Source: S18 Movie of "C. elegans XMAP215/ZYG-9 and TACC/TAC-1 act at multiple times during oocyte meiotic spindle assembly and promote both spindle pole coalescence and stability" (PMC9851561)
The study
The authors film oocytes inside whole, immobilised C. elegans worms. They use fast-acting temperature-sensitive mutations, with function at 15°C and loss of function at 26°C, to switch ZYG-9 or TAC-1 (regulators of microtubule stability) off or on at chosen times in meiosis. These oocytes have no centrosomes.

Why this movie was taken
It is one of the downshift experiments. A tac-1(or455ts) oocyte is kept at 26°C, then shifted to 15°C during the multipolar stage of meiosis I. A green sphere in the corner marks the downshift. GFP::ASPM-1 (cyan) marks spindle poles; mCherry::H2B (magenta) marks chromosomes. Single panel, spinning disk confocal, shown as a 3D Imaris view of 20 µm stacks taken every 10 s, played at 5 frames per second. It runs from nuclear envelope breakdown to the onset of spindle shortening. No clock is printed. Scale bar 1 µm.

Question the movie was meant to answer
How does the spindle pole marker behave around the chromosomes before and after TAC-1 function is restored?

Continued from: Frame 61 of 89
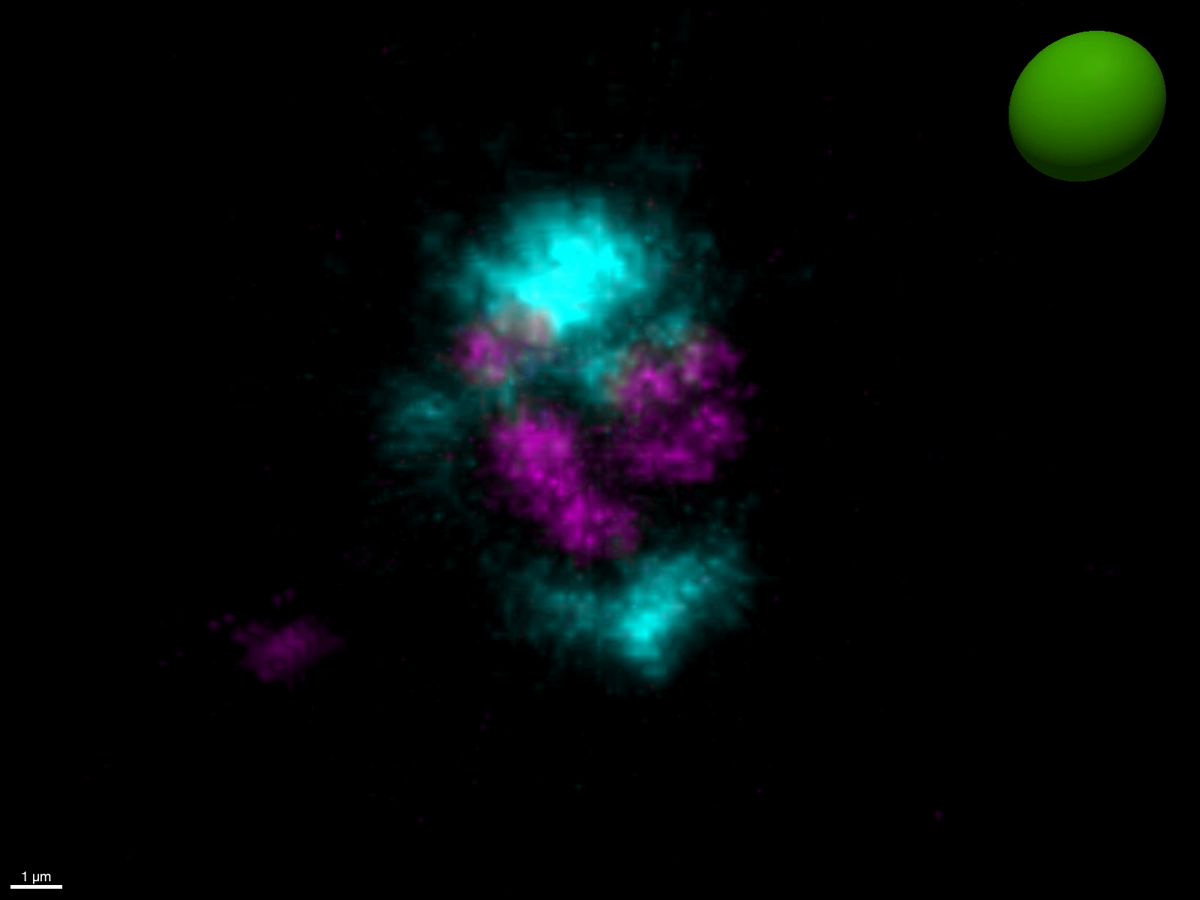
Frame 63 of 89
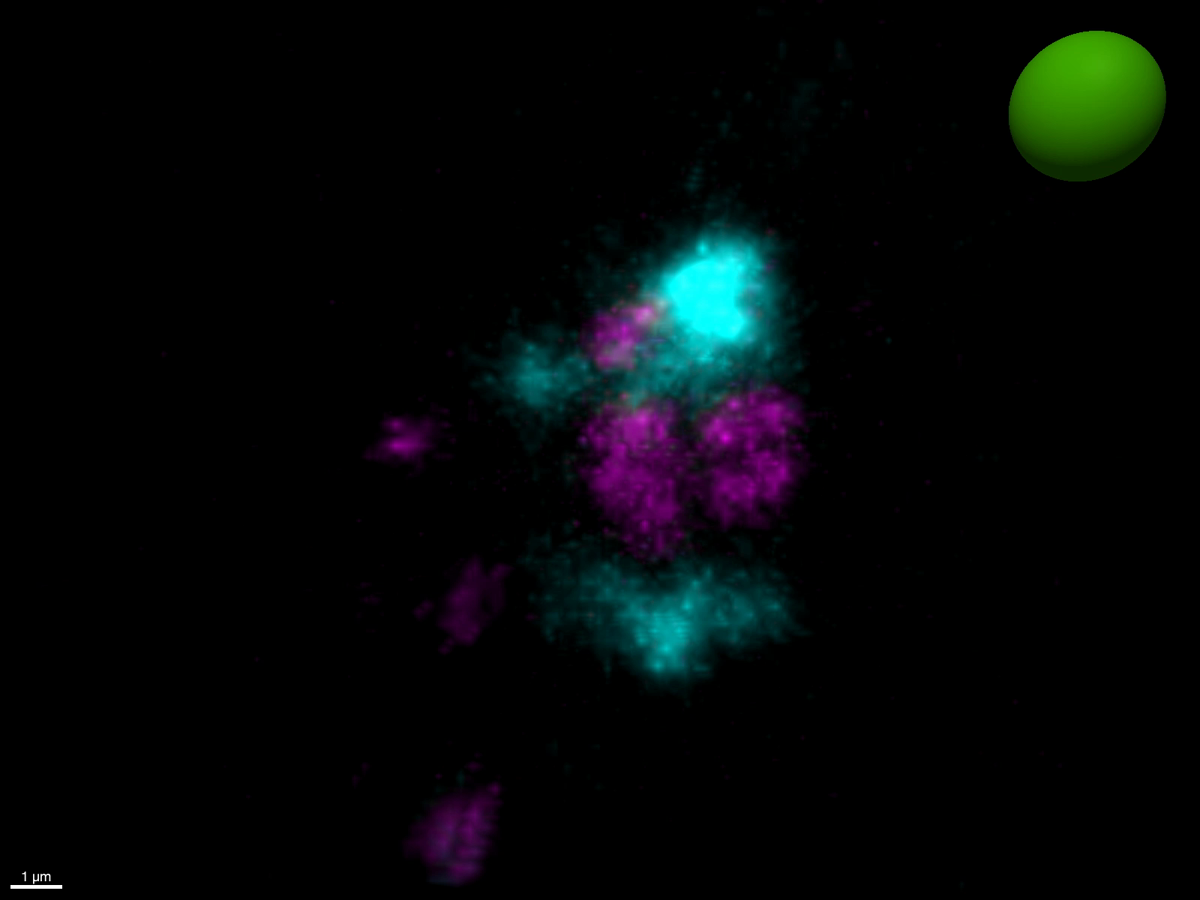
The spindle keeps two poles about 300 s after the downshift, and its larger pole is becoming more compact. Over the two steps this pole's diffuse ASPM-1 halo shrinks around a brighter, denser core, as expected if motors are drawing minus ends together. The spindle axis also tilts in the last 10 s, so a changed view may exaggerate the effect. The smaller pole stays a dim, broad crescent whose brightest part is a central point, so the two poles are not maturing equally.

Stray ASPM-1 on the flank draws into a discrete patch near the lone bivalent, still linked to the larger pole by a faint band. This could be a bundle awaiting capture.

The other bivalents now form two groups side by side near mid-spindle, which strengthens the case for partial congression, while the lone one stays polar. Pole separation holds near 7 µm, so shortening has not begun. The H2B bodies outside the spindle are probably sperm nuclei.

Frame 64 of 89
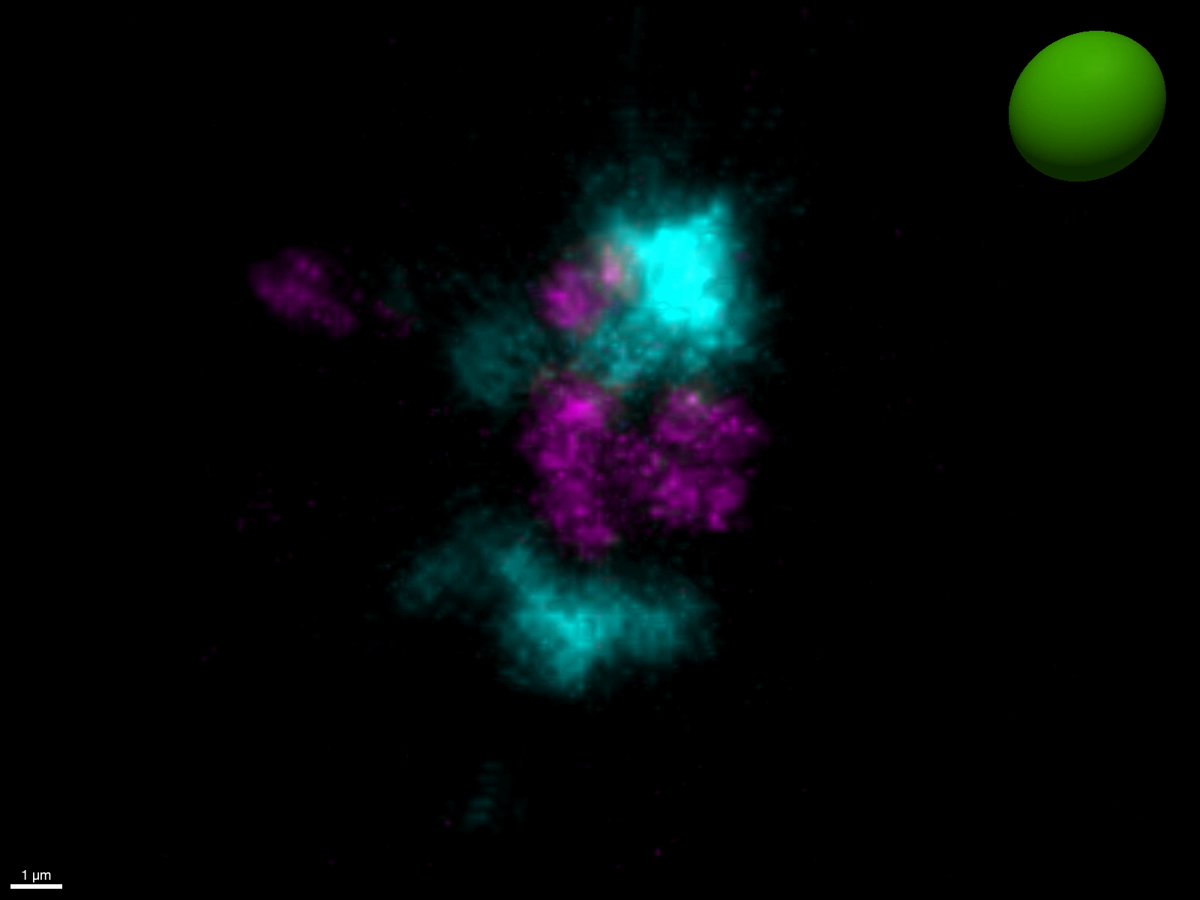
The spindle keeps two unequal poles about 310 s after the downshift, and the weaker one may be gaining organised microtubule minus ends. ASPM-1 in this smaller pole brightens over 10 s and gathers into a thicker mass that still tapers away from the chromosomes, but a side arm extends along one flank, so focusing is incomplete. The larger pole keeps its dense core, although its halo has widened again, so the compaction I described was not a steady trend.

The flank patch becomes dimmer and more diffuse rather than visibly joining a pole. It may be dispersing, but the spindle also shifts and its axis tilts further, so a depth change could contribute.

The lone bivalent stays against the larger pole, while the other two groups remain near mid-spindle, so congression has not advanced. Pole separation is still about 7 µm, with no shortening. The outlying H2B bodies are displaced independently of the spindle, supporting their identity as sperm nuclei.

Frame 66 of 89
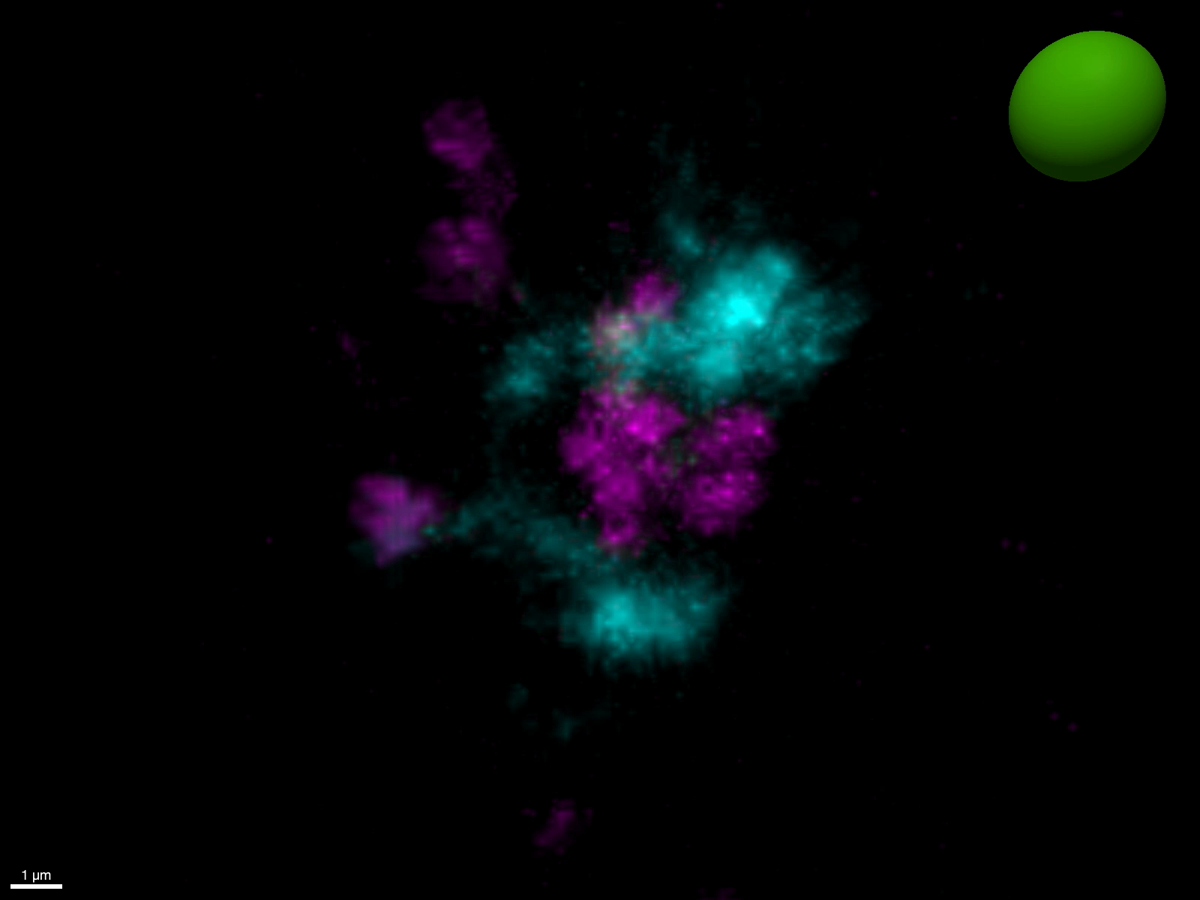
The spindle remains two-poled about 330 s after the downshift, but its poles are still being remodelled in opposite directions. The larger pole keeps a dense ASPM-1 core for 10 s, then becomes dimmer and broader, with only a small bright centre. Its minus ends may be loosening again, though a tilt or depth change could contribute. The smaller pole briefly shows two bright lobes, which then form a single, more compact mass, while its side arm fades to a thin strand. This suggests local gathering there.

The flank patch persists and sharpens, linked to the larger pole by a band, so the dispersal I suggested earlier now looks unlikely.

The lone, two-lobed bivalent stays near the larger pole, and the other groups hold near mid-spindle. Pole separation drops from about 7 to 6.3 µm only in the last 10 s, too brief to establish shortening. The newly visible outlying H2B bodies are probably sperm nuclei; the one at the side arm's end may simply overlap it in projection.

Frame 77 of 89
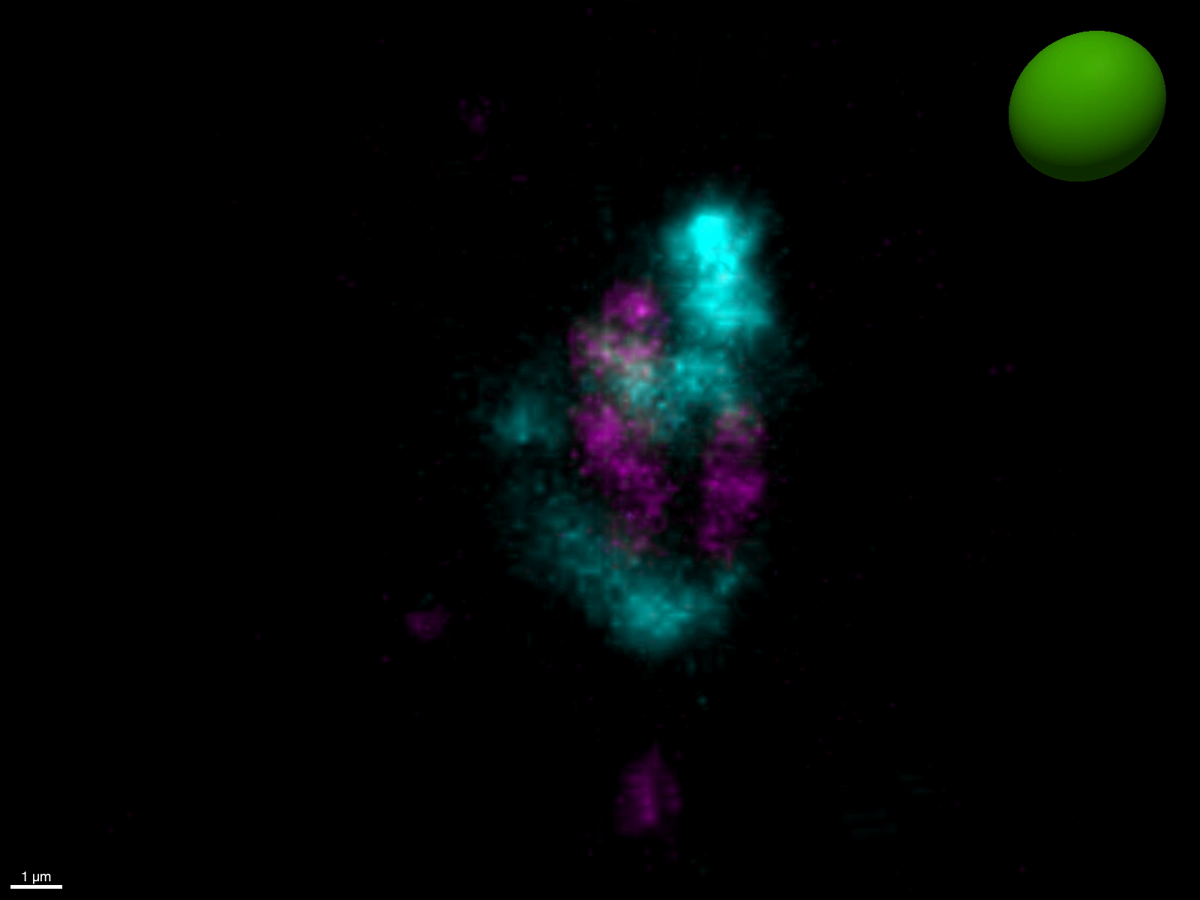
The larger pole is gathering toward its outer end about 430 s after the downshift, but has not fully resolved. Within 20 s its ASPM-1 separates into an outer focus and an inner one between the lone bivalent and the rest. The two stay bridged, then the outer focus becomes dense and bright while the inner one dims, consistent with minus ends being moved outward. The earlier broadening was therefore probably two foci, not simple loosening, and the flank patch is the end of this inner band.

The smaller pole spreads and dims midway, then tapers again, with an arm still along one flank.

The two mid-spindle bivalent groups now look like narrow bars along the pole axis. They have become narrower without getting longer, so a turn of the spindle that stacks bivalents along the line of sight explains this better than stretching by bipolar tension. The lone bivalent stays beside the larger pole, perhaps held by the inner band. Pole separation fluctuates between about 5.2 and 6.7 µm, without sustained shortening. The H2B body at the side arm's end moves away independently, confirming that it was not attached.

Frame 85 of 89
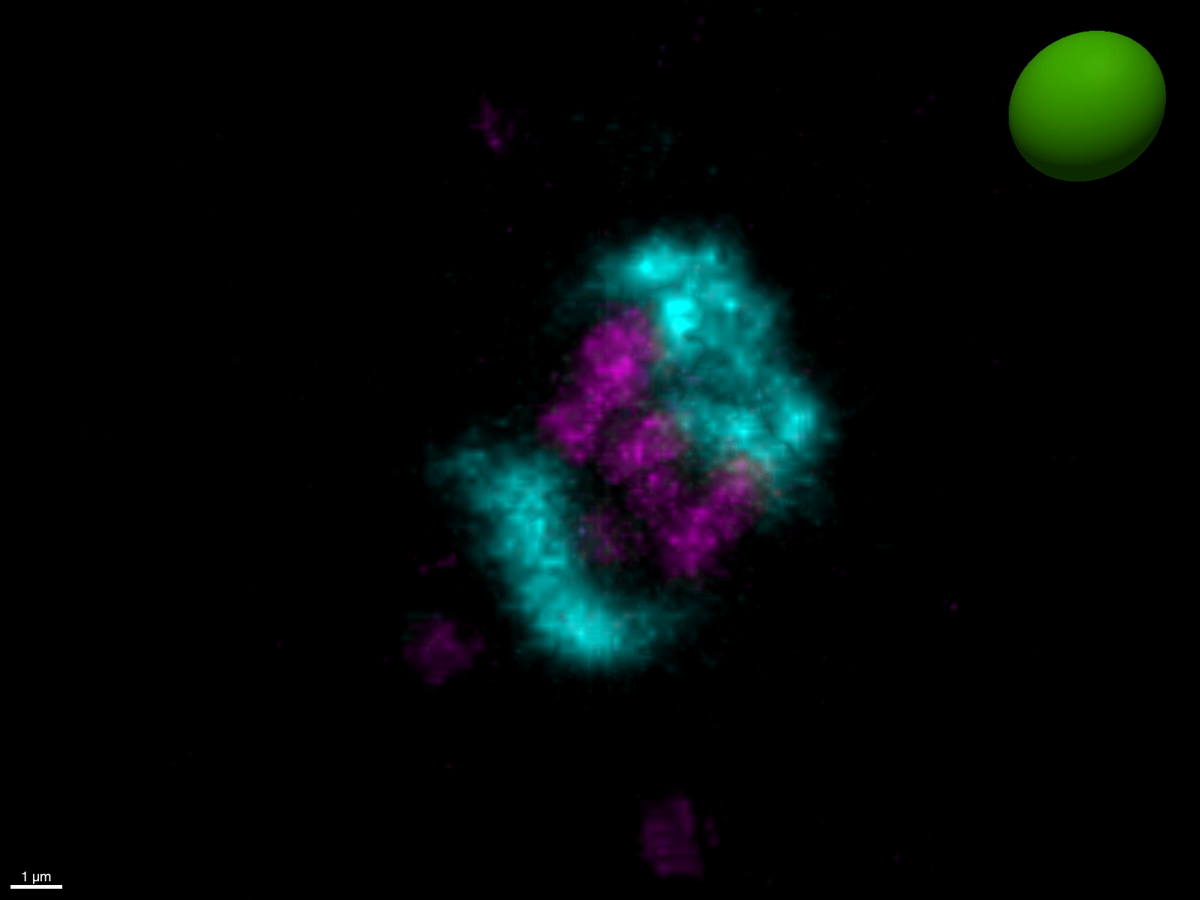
The spindle has reorganised into two broad ASPM-1 poles facing each other across the chromosomes, about 500 s after the downshift. Within 30 s the smaller pole and its side arm form one brighter bar. The larger pole's dense core then spreads along its flank over the next 40 s, becoming a wide cap with several small bright spots. Rotation probably contributes early, but the bivalents largely keep their arrangement during this later spreading, which favours real redistribution of minus ends. My suggestion that the larger pole was gathering into its outer focus therefore did not hold.

The pole axis now runs obliquely, and the formerly lone bivalent lies in a staggered row with the others between the poles, so the group is closer to an equatorial arrangement.

Pole centres are now about 5.4 µm apart, after dipping to 4.7 µm and recovering, so shortening is not established. The poles span about 4.4 and 3.6 µm across the axis, compared with roughly 1.5 to 2.3 µm late in a downshifted control oocyte. In normal oocytes, ASPM-1 poles broaden and fade during anaphase (PMC7328010), but these are bright and the homologues are still together. Their breadth therefore more likely reflects incomplete focusing, which fits partial rescue by TAC-1.

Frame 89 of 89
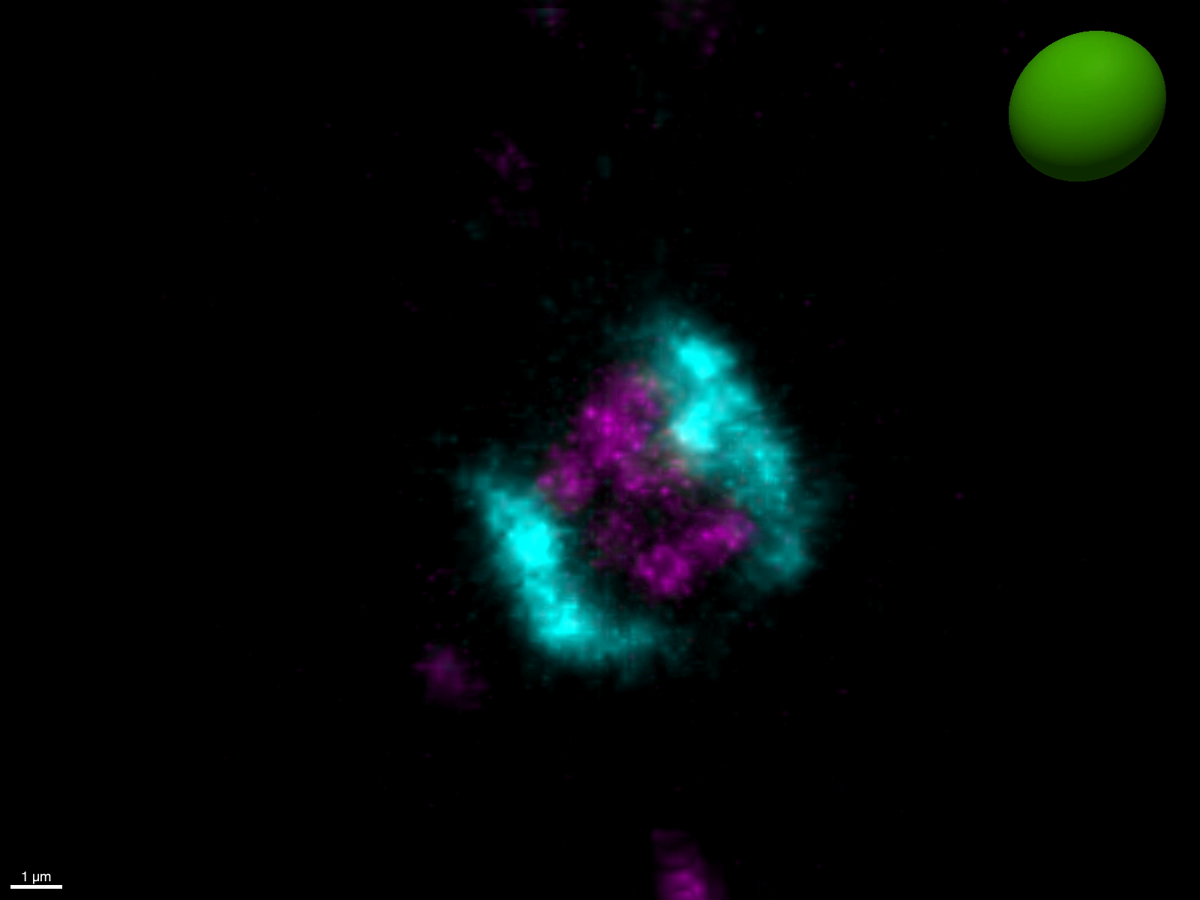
The oocyte ends the movie with a two-poled spindle about 540 s after the downshift, perhaps at the onset of shortening. Pole centres go from about 5.4 to 4.6 µm apart over 40 s, mainly as the larger pole moves inward. However, the chromosome group looks about 12% smaller over the same time, so a change in depth or tilt could account for most of the drop, and shortening is only suggested.

The larger pole thins from a deep, patchy cap about 2.5 µm thick into a bar of about 1.6 µm with two bright spots, while the smaller pole brightens along a similar bar. This exceeds the apparent shrinkage, so minus ends are probably being gathered into flatter bands, although an edge-on turn could look alike. The bivalents remain staggered between the poles, with no homologue separation. A downshifted control oocyte ends with a similar chromosome spread along its axis, but its poles are about 2 µm wide rather than 3 µm.

Overall, with TAC-1 impaired, ASPM-1 built two lopsided poles with stray clusters. After TAC-1's return it spread out, then consolidated slowly into two persistent poles. That fits late rescue of bipolarity with incomplete focusing, but this one oocyte cannot exclude slow recovery without TAC-1.

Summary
C. elegans oocytes lack centrosomes, so motors and microtubule regulators must gather minus ends, marked by ASPM-1, into two poles around six bivalents. At 0 s, near nuclear envelope breakdown, the bivalents are scattered and ASPM-1 is faint. By about 60 s, with TAC-1 presumably impaired, ASPM-1 forms peripheral bands, and by 140 s at least three foci. Two dominate by 190 s, but a flank strand remains and extra foci appear among the bivalents around 260 s.

The downshift comes at about 300 s. Over the next 140 s or so the share of ASPM-1 in bright pole material falls from about 55% to 26%: one pole fades to a diffuse arc, and the other appears elongated or double. From about 450 s, ASPM-1 consolidates into two unequal poles, and most bivalents move toward mid-spindle, although cores, side arms and inner foci keep remodelling. By about 800 s two broad poles face each other. Over the last 40 s they appear to draw from 5.4 to 4.6 µm apart, but the chromosome group shrinks almost in proportion, so shortening is only suggested.

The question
The movie answers the question partly. Before the downshift, three or more sites (frames 15–16) become two lopsided masses (18–20), then foci are added among the bivalents (27–28). The early three-site stage is not itself a defect, because a downshifted control oocyte passes through it too. The clusters among the bivalents fit TAC-1 or ZYG-9 loss, which lets microtubule bundles form between bivalents and makes foci merge and split (PMC7328010). After the shift, ASPM-1 first disperses (33–45), then gathers into two persistent poles (48–63) that end broad and opposed (85–89). This fits late rescue of bipolarity by restored TAC-1.

Other movies of the study help. The downshifted control has two opposed poles with most bivalents between them about 120–160 s after its shift, whereas this oocyte takes about 500 s and its poles stay wider (about 3 against 2 µm). A tac-1 oocyte switched off at the multipolar stage keeps several separate foci for minutes and ends with one large ASPM-1 mass plus a small satellite. The contrast is still not clean: two main poles already existed here at the shift, extra clusters persisted long afterwards (63–77), and spindle rotation confuses focus counts. Without a mutant kept at 26°C throughout with the same markers, one oocyte cannot separate TAC-1 recovery from time.

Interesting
1. One compact pole loosens after the downshift before reforming (frames 33–48). Correction may involve releasing and recapturing minus ends. Cooling alone looks less likely, because the downshifted control shows no similar loss of bright ASPM-1, but it had no compact poles to lose. I am fairly confident of the loosening but not of its cause. Downshifting control oocytes that already have tight poles, with labelled tubulin, would test this.

2. The poles stay unequal for minutes (frames 63–77), one dense and the other diffuse, yet become more similar by frame 89. Minus-end material may be exchanged between poles or recruited afresh. Confidence is moderate, since depth affects brightness. Photobleaching or photoconverting ASPM-1 at one pole, with intensity measured in 3D, would distinguish these.

3. One bivalent stays beside the larger pole while the others lie near mid-spindle, and an inner ASPM-1 focus lies between them (frames 63–77). An uncaptured bundle may hold it there until that focus disperses. The association is fairly clear, but the causal link is a guess. Tracking bivalents in 3D with labelled tubulin and ablating the focus would test it.

